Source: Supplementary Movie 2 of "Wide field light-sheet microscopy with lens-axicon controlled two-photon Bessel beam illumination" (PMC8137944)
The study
The authors build a two-photon light-sheet microscope whose Bessel beam can be lengthened or shortened with simple lenses, and test it on living medaka fish (Oryzias latipes), from embryos to juveniles.

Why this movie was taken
It is part of a test of long-term imaging of embryonic development. One living embryo of the transgenic FLT4-EGFP strain, removed from its chorion and held in agarose gel, is seen in lateral view (Supplementary Movie 1 gives the dorsal view). Green is EGFP, which this strain expresses in lymphatic endothelial cells; the paper does not name the other green structures in the movie. Each frame is a 3D rendering of a z-stack with 2 µm steps (100 ms per slice), taken with the stage moving continuously. Volumes were recorded every 5 min; the movie has 76 frames from 80 to 155 hours post fertilization (printed clock), so about 1 h per frame. Scale bar 200 µm. Single panel, no treatment.

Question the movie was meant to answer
How do the number, position, shape and arrangement of EGFP-labelled cells change across the embryo over this period, and does this differ between body regions?

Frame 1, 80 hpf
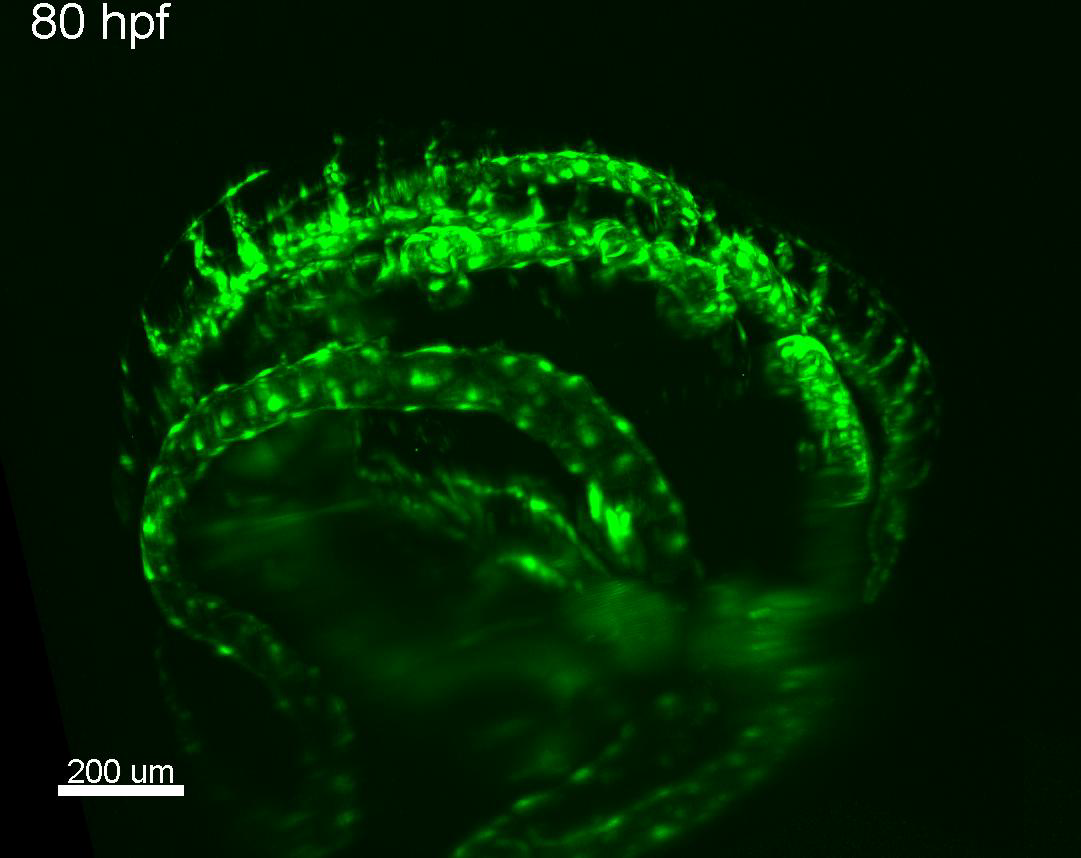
This is a living medaka embryo curled around its yolk, with EGFP reporting activity of the flt4 promoter. Flt4 (VEGFR3) is the endothelial receptor for VEGF-C. In zebrafish, flt4 reporters mark veins as well as lymphatic structures, and lymphatic precursors sprout from the posterior cardinal vein (PMC8205915). Label alone therefore cannot identify a lymphatic vessel here. The experiment follows one embryo for about three days to ask how labelled cells multiply, move and assemble in each region.

At 80 hpf the pattern is already regional. Along the body axis, labelled cells form longitudinal cords from which thin processes rise dorsally; farther along, toward what is probably the tail, these form a regular, closely spaced ladder that suggests intersegmental vessels. Over the yolk, separate bright cell bodies stud the walls of a tube roughly 100 µm wide, probably a large vitelline vein returning blood to the heart. Its spaced cells fit a thin endothelium stretched around a wide lumen.

The rounded mid-axis clusters look like part of the trunk, but the dorsal view of the same embryo (Supplementary Movie 1) shows wide tubes bulging beside the body over the yolk. They are therefore probably further loops of yolk vein, seen partly end-on or through the trunk. The compact, very bright structure beneath the ladder lies beside the tail in that view and is probably another such loop. Deeper yolk signal is too blurred to resolve cells.

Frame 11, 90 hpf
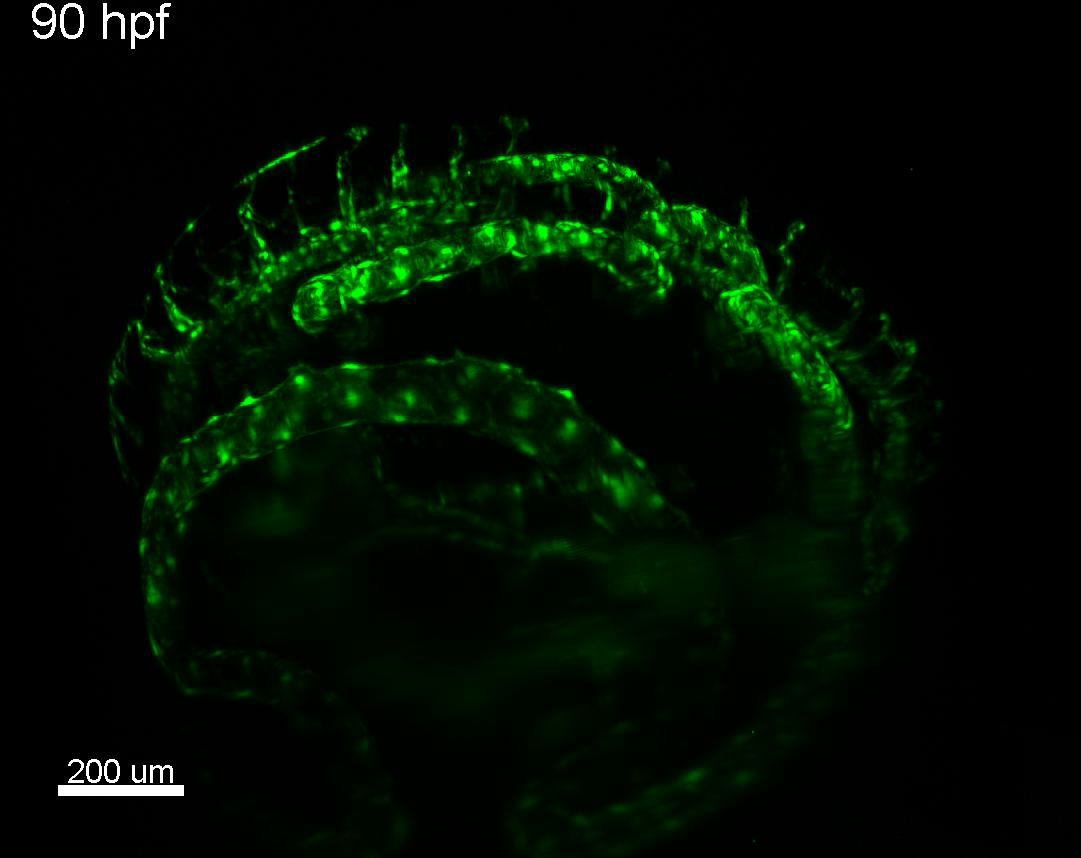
The embryo's body is shifting along the yolk while its dorsal vessels sprout and extend. The blunt-ended ventral cord seems to grow away from the probable tail, but its tip and a ring of labelled cells farther back travel together, about 150 µm at a fairly steady pace. Nearby dorsal sprouts move the same way, slightly less, while the vitelline vein's upper arch stays nearly in place. Most of the shift is therefore displacement rather than tip growth, probably from axis elongation or rolling of the body. The rounded mid-axis cluster noted earlier now proves to be this cord's blunt end. In the dorsal view the tube turns back toward the body there, so the end is probably a bend of a yolk-vein loop, not a free growing tip.

The dorsal sprouts stand out as thin columns, some with forked tips. A fine longitudinal process lengthens tailward, against the body's drift, so this looks like real extension. In zebrafish, intersegmental sprouts branch and fuse dorsally into a longitudinal vessel; that is probably happening here. Overall brightness fluctuates between volumes, so the dimmer signal does not show flt4 shutting down.

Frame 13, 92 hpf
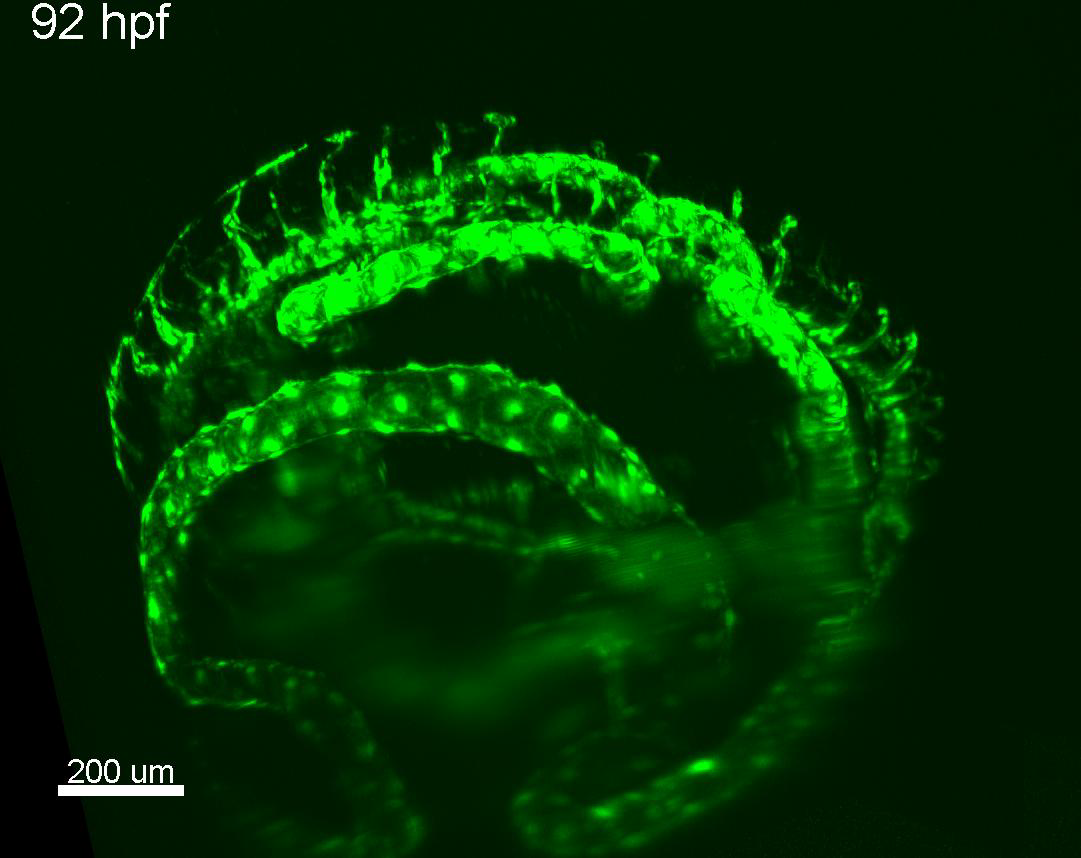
The embryo keeps shifting along its yolk, with little remodelling of the vessels themselves. The ventral cord's blunt end advances roughly 25 µm in two hours, close to its earlier pace, and the nearest dorsal sprouts travel almost as far while keeping their spacing and forked tips. The fine longitudinal process moves with them, still separated by a small unlabelled gap from the next sprout, so there is no clear further extension or fusion yet.

In the vitelline vein, cells along the upper arch keep their order and spacing, drifting perhaps 15 µm the same way, with no visible division. The wall is probably carried passively by the embryo or yolk surface. Faint lines between the bright cell bodies look like cell borders, supporting a lining of broad, flat endothelial cells.

EGFP looks stronger everywhere, but the empty background brightens too, so this is not evidence of flt4 induction. Saturation now prevents counting cells in the cords.

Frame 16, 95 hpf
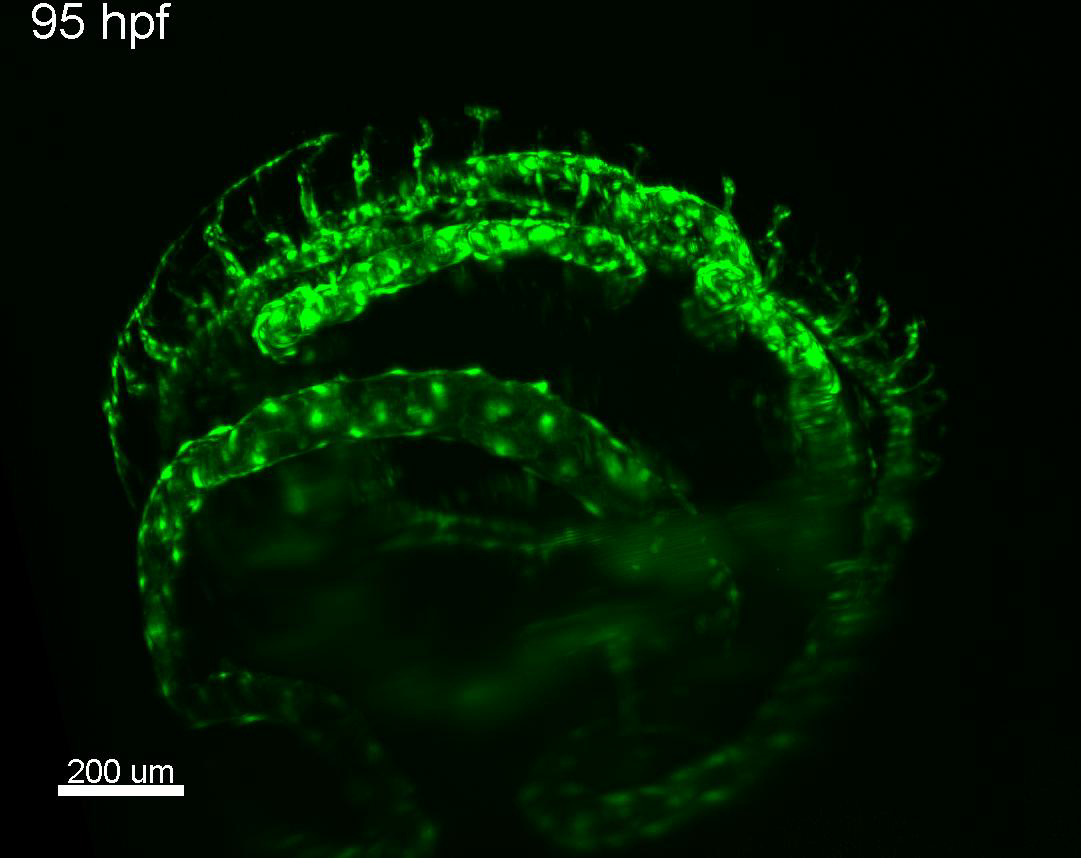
The dorsal sprouts are linking into a continuous longitudinal vessel. The fine process that was still separated from the next sprout at 92 hpf now runs unbroken into that sprout's tip, and weaker stretches away from the tail have filled in. This looks like end-to-end joining of neighbouring endothelial tips, as in zebrafish, though EGFP continuity cannot show a shared lumen or flow. The next few sprouts tailward remain separate, so joining is uneven along the axis.

The ventral cord's blunt end advances about 40 µm, roughly twice as far as its hooked rear end, with nearby sprouts in between. Uneven drift points to stretching, bending or turning of the loop with the body, rather than rigid rolling alone. Reduced saturation reveals a meshwork of cells around the blunt end, as expected where a cell-lined tube bends and its wall is seen nearly end-on.

In the vitelline vein, two neighbouring cell bodies that were already separate at 92 hpf have drifted closer together and now look like a close pair. They did not arise from one cell in this interval, so no division is evident here; their neighbours keep their order.

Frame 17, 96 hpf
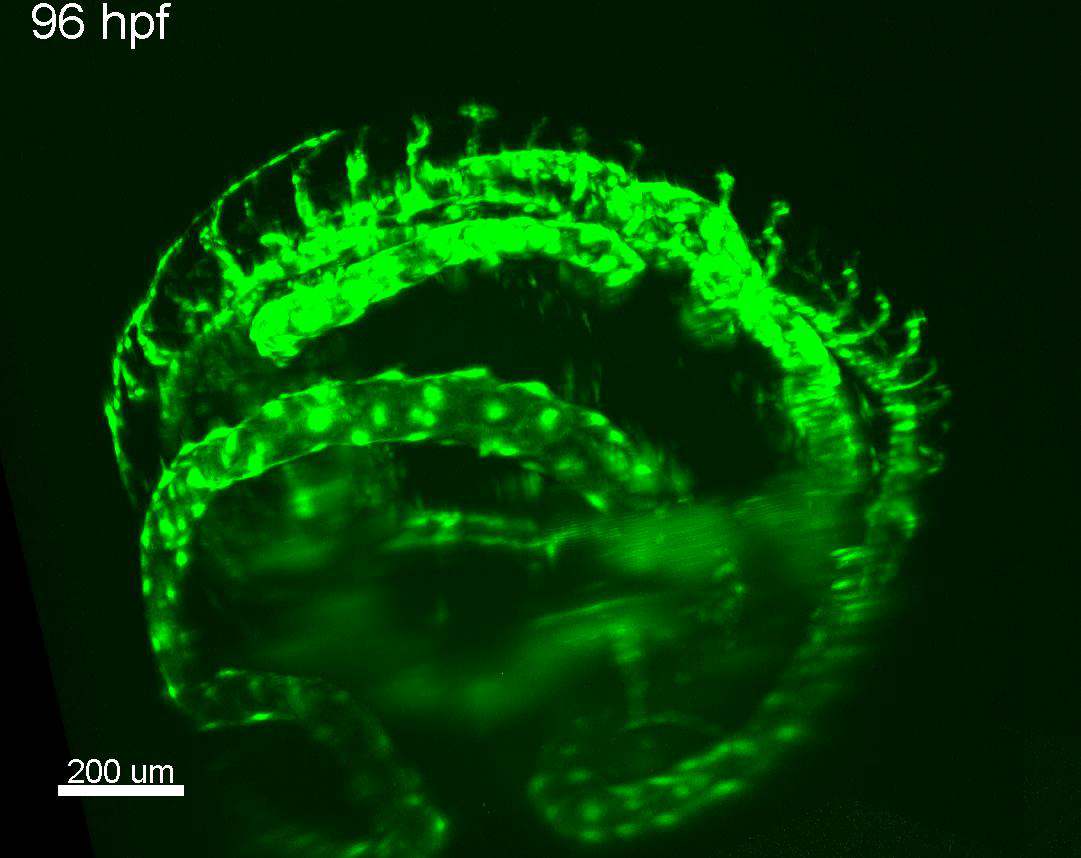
The embryo changes little in this hour, and its drift has slowed. The ventral cord's blunt end advances no more than about 10 µm, compared with about 40 µm over the previous interval, while its hooked rear end stays almost in place. The nearby dorsal sprouts move about as far as the blunt end. The movement is therefore intermittent, which suits bouts of bending or shifting better than steady tip growth.

The joined dorsal vessel remains continuous, so its endothelial connection persists. The next sprouts tailward still have separate tips, and no new joining is evident.

Vitelline endothelial cells keep their order. The close pair now lies only about 20 µm apart; because these two bodies were separate well before they met, they are neighbours brought together in the wall, or overlapping in view, rather than new daughters. The lower yolk vessels shift about 10–20 µm opposite to the cord, perhaps because the embryo or yolk turns slightly. Spaced cell bodies along the vessel-like band curving beneath the yolk suggest a similar thin endothelium. Signal and background brighten together, so this is not flt4 induction.

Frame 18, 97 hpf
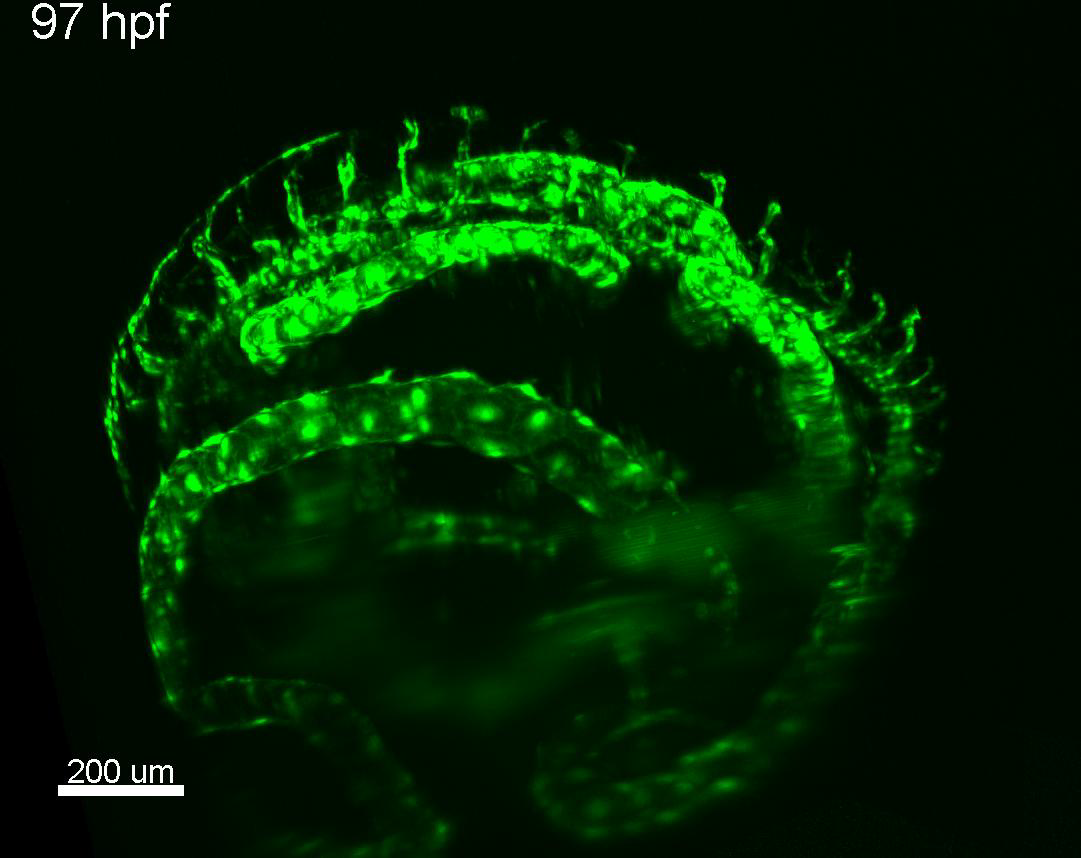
The dorsal longitudinal vessel is probably extending tailward again. Its leading end holds its place while the neighbouring sprouts drift about 15 µm the other way, so it now reaches almost over the next sprout. A dimmer volume would, if anything, hide a thin tip, which favours real elongation, though one hour's gain is small and no fusion is clear.

The ventral cord keeps sliding. Both its ends move about 20 µm together this time, unlike the uneven shift before 95 hpf. That suits intermittent body bending or shifting better than sustained lengthening of the cord. Far tailward sprouts barely move.

Vitelline endothelial cells drift roughly 15 µm in the same direction with their order largely kept, so the vein is probably carried along. The close pair in its upper arch has parted again, to about 35 µm, close to the distance between these two cells before they converged, so local shifting within the wall explains it better than separating daughters.

With less saturation, rounded cell bodies and a thin outer rim show along the cord, as in the vitelline vein, which supports a tube lined by endothelium.

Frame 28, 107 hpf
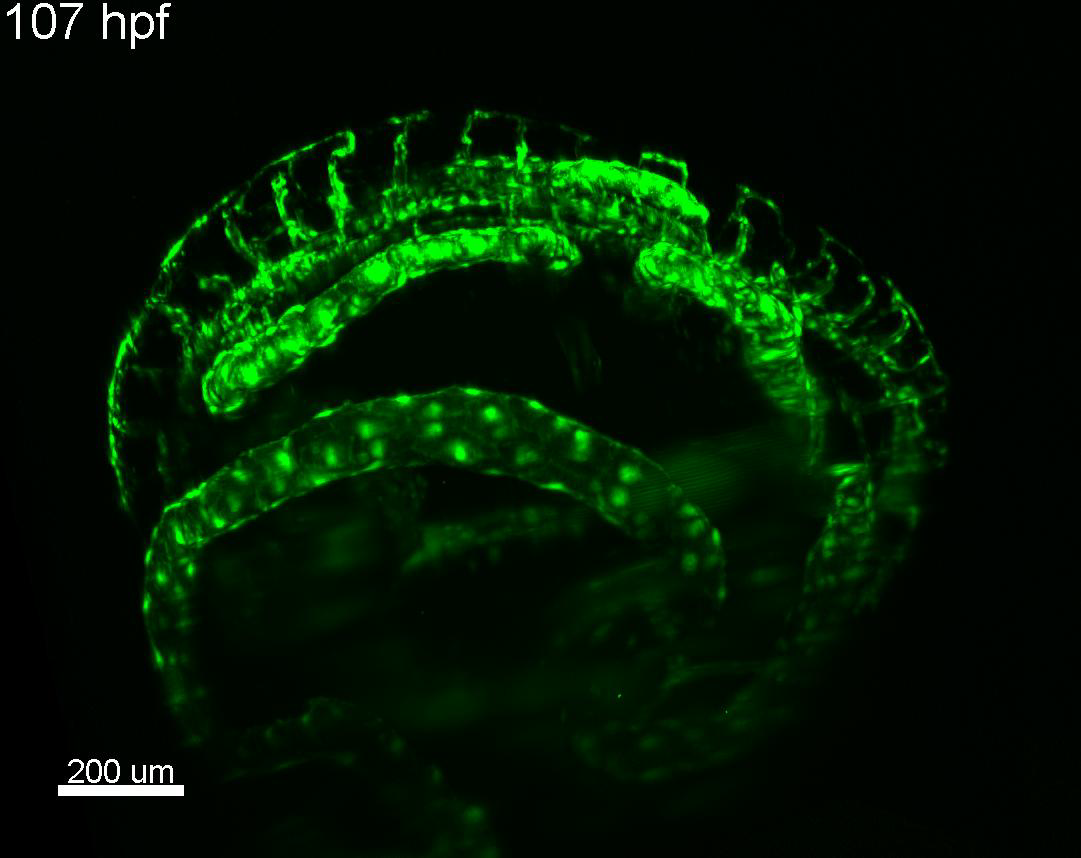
The dorsal vessel network is closing by local joins at several places along the body, not by one front moving tailward. By about 100 hpf, mid-axis sprouts are already arching toward their neighbours, and by 107 hpf two pairs have become square-topped bridges. Hooked tailward sprouts are also linking tip to tip. The original longitudinal vessel joins the next, curl-tipped sprout only in the last couple of hours. Its tip stayed nearly in place while that sprout drifted about 100 µm toward it, so relative to its own tissue it probably elongated about one segment, supporting the 97 hpf reading. Some gaps remain, and lumens or flow are not shown.

The ventral cord's blunt end slides and dips about 110 µm toward the yolk, its rear end about 75 µm, with little change in length, favouring movement with body and yolk over growth.

The vitelline vein keeps its scattered endothelial cell bodies. One body in its upper arch, which had looked single or double from volume to volume, resolves into two at 99 hpf, about 20 µm apart, and they stay apart at about 30 µm by 107 hpf. This may be a cell division, though two overlapping cells sliding apart would look similar. Deep yolk vessels dim, but this does not establish loss of flt4 expression.

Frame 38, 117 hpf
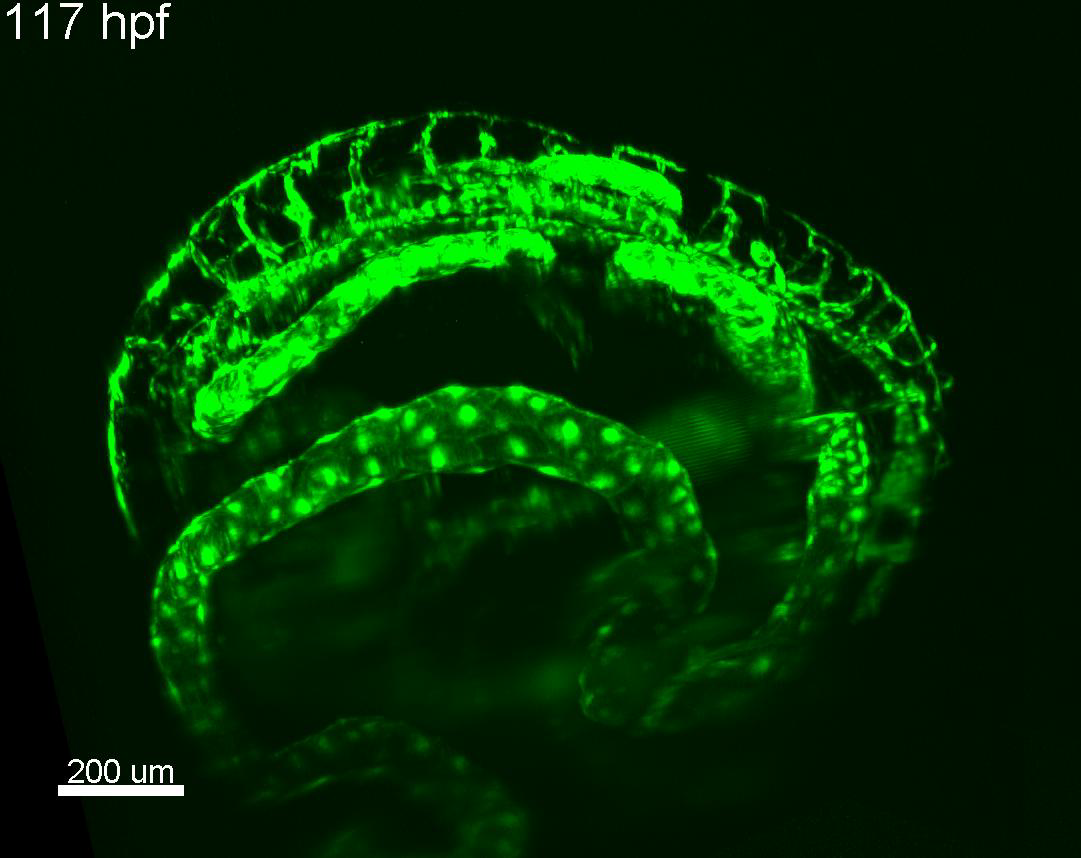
The dorsal network is becoming a longer run of vessel, with mid-axis gaps closing. At 107 hpf the curl-tipped sprout, the next column and the first square bridge were still partly separate. By 117 hpf a nearly unbroken labelled line arches over them, and the hooked tailward sprouts look more continuously linked too. Breaks remain beside the second bridge, so joining stays patchy. This probably reflects tips and bridges fusing end to end, with cells then spreading along the join, though perfusion is not shown.

Displacement has slowed. The ventral cord's blunt and rear ends both move only about 40 µm in ten hours, and its length barely changes. The mid-axis sprouts drift farther, about 70 µm, so the dorsal tissue is shifting or bending relative to the cord.

Vitelline endothelial cells keep their scattered spacing. At the vein's tailward end, a curved channel with distinct walls replaces a diffuse band, perhaps through yolk vessel remodelling or by turning into clearer view. Brightness and background rise together, so flt4 induction cannot be inferred.

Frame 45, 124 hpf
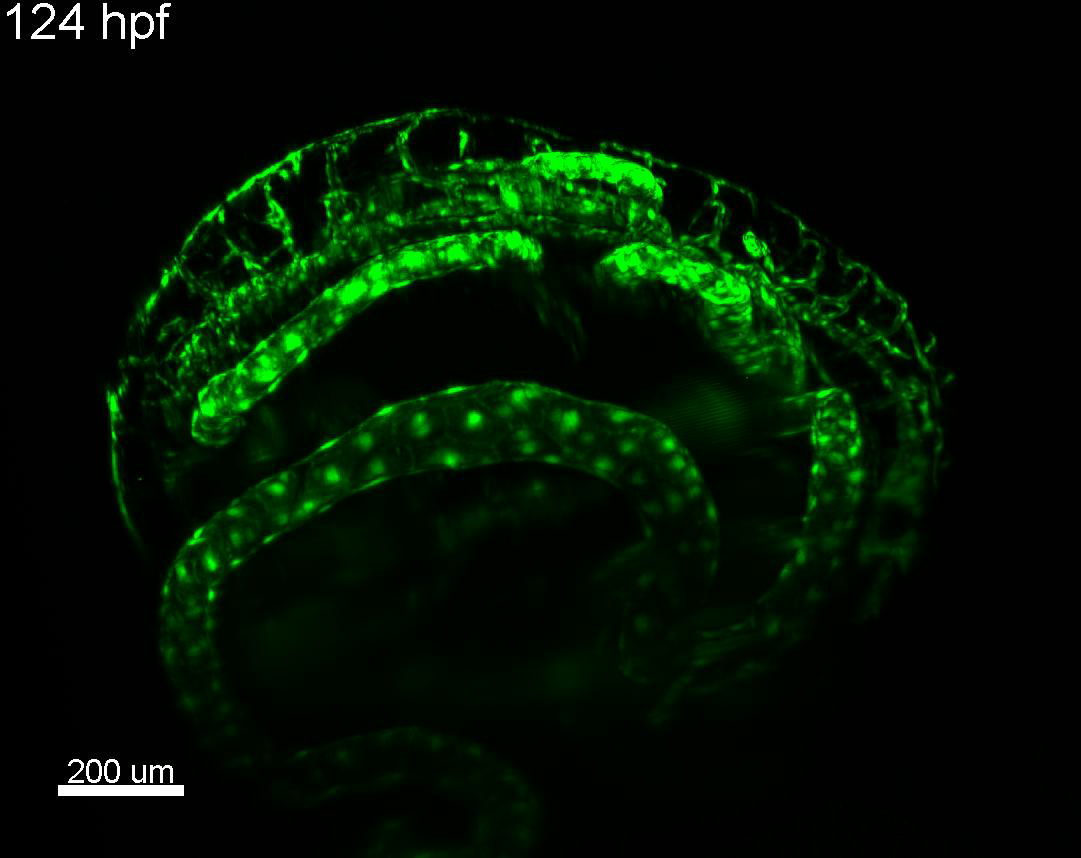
The dorsal vessel line appears nearly complete by 124 hpf, and reshaping is now mostly local. The break beside the second bridge is crossed by a faint line, visible although the whole volume is dimmer, which suggests neighbouring endothelial tips have joined.

At the first bridge, the network also loses a link. Its tailward column pulls its upper end back from the dorsal vessel from about 118 hpf, and by 124 hpf hangs in this view as an isolated spindle. The dorsal view shows its base still attached and its top withdrawn by roughly 35–40 µm, so this looks like retraction or pruning of one connection. In zebrafish, sprouts over the yolk can regress as networks are refined (PMC13723401); the cause here is unknown. The bridge's other column bows into a C by 122 hpf. Its foot follows a longitudinal strand that joins the two column bases and is already present at 103 hpf in the dorsal view, so it need not be a new extension.

Mid-axis columns slide about 35 µm away from the tail, keeping their spacing, while the ventral cord and tailward tips barely move. With less saturation, the cord shows large, spaced cell bodies like those in the vitelline vein, fitting a yolk-vein loop. Tissue and background dim together, so flt4 downregulation cannot be inferred.

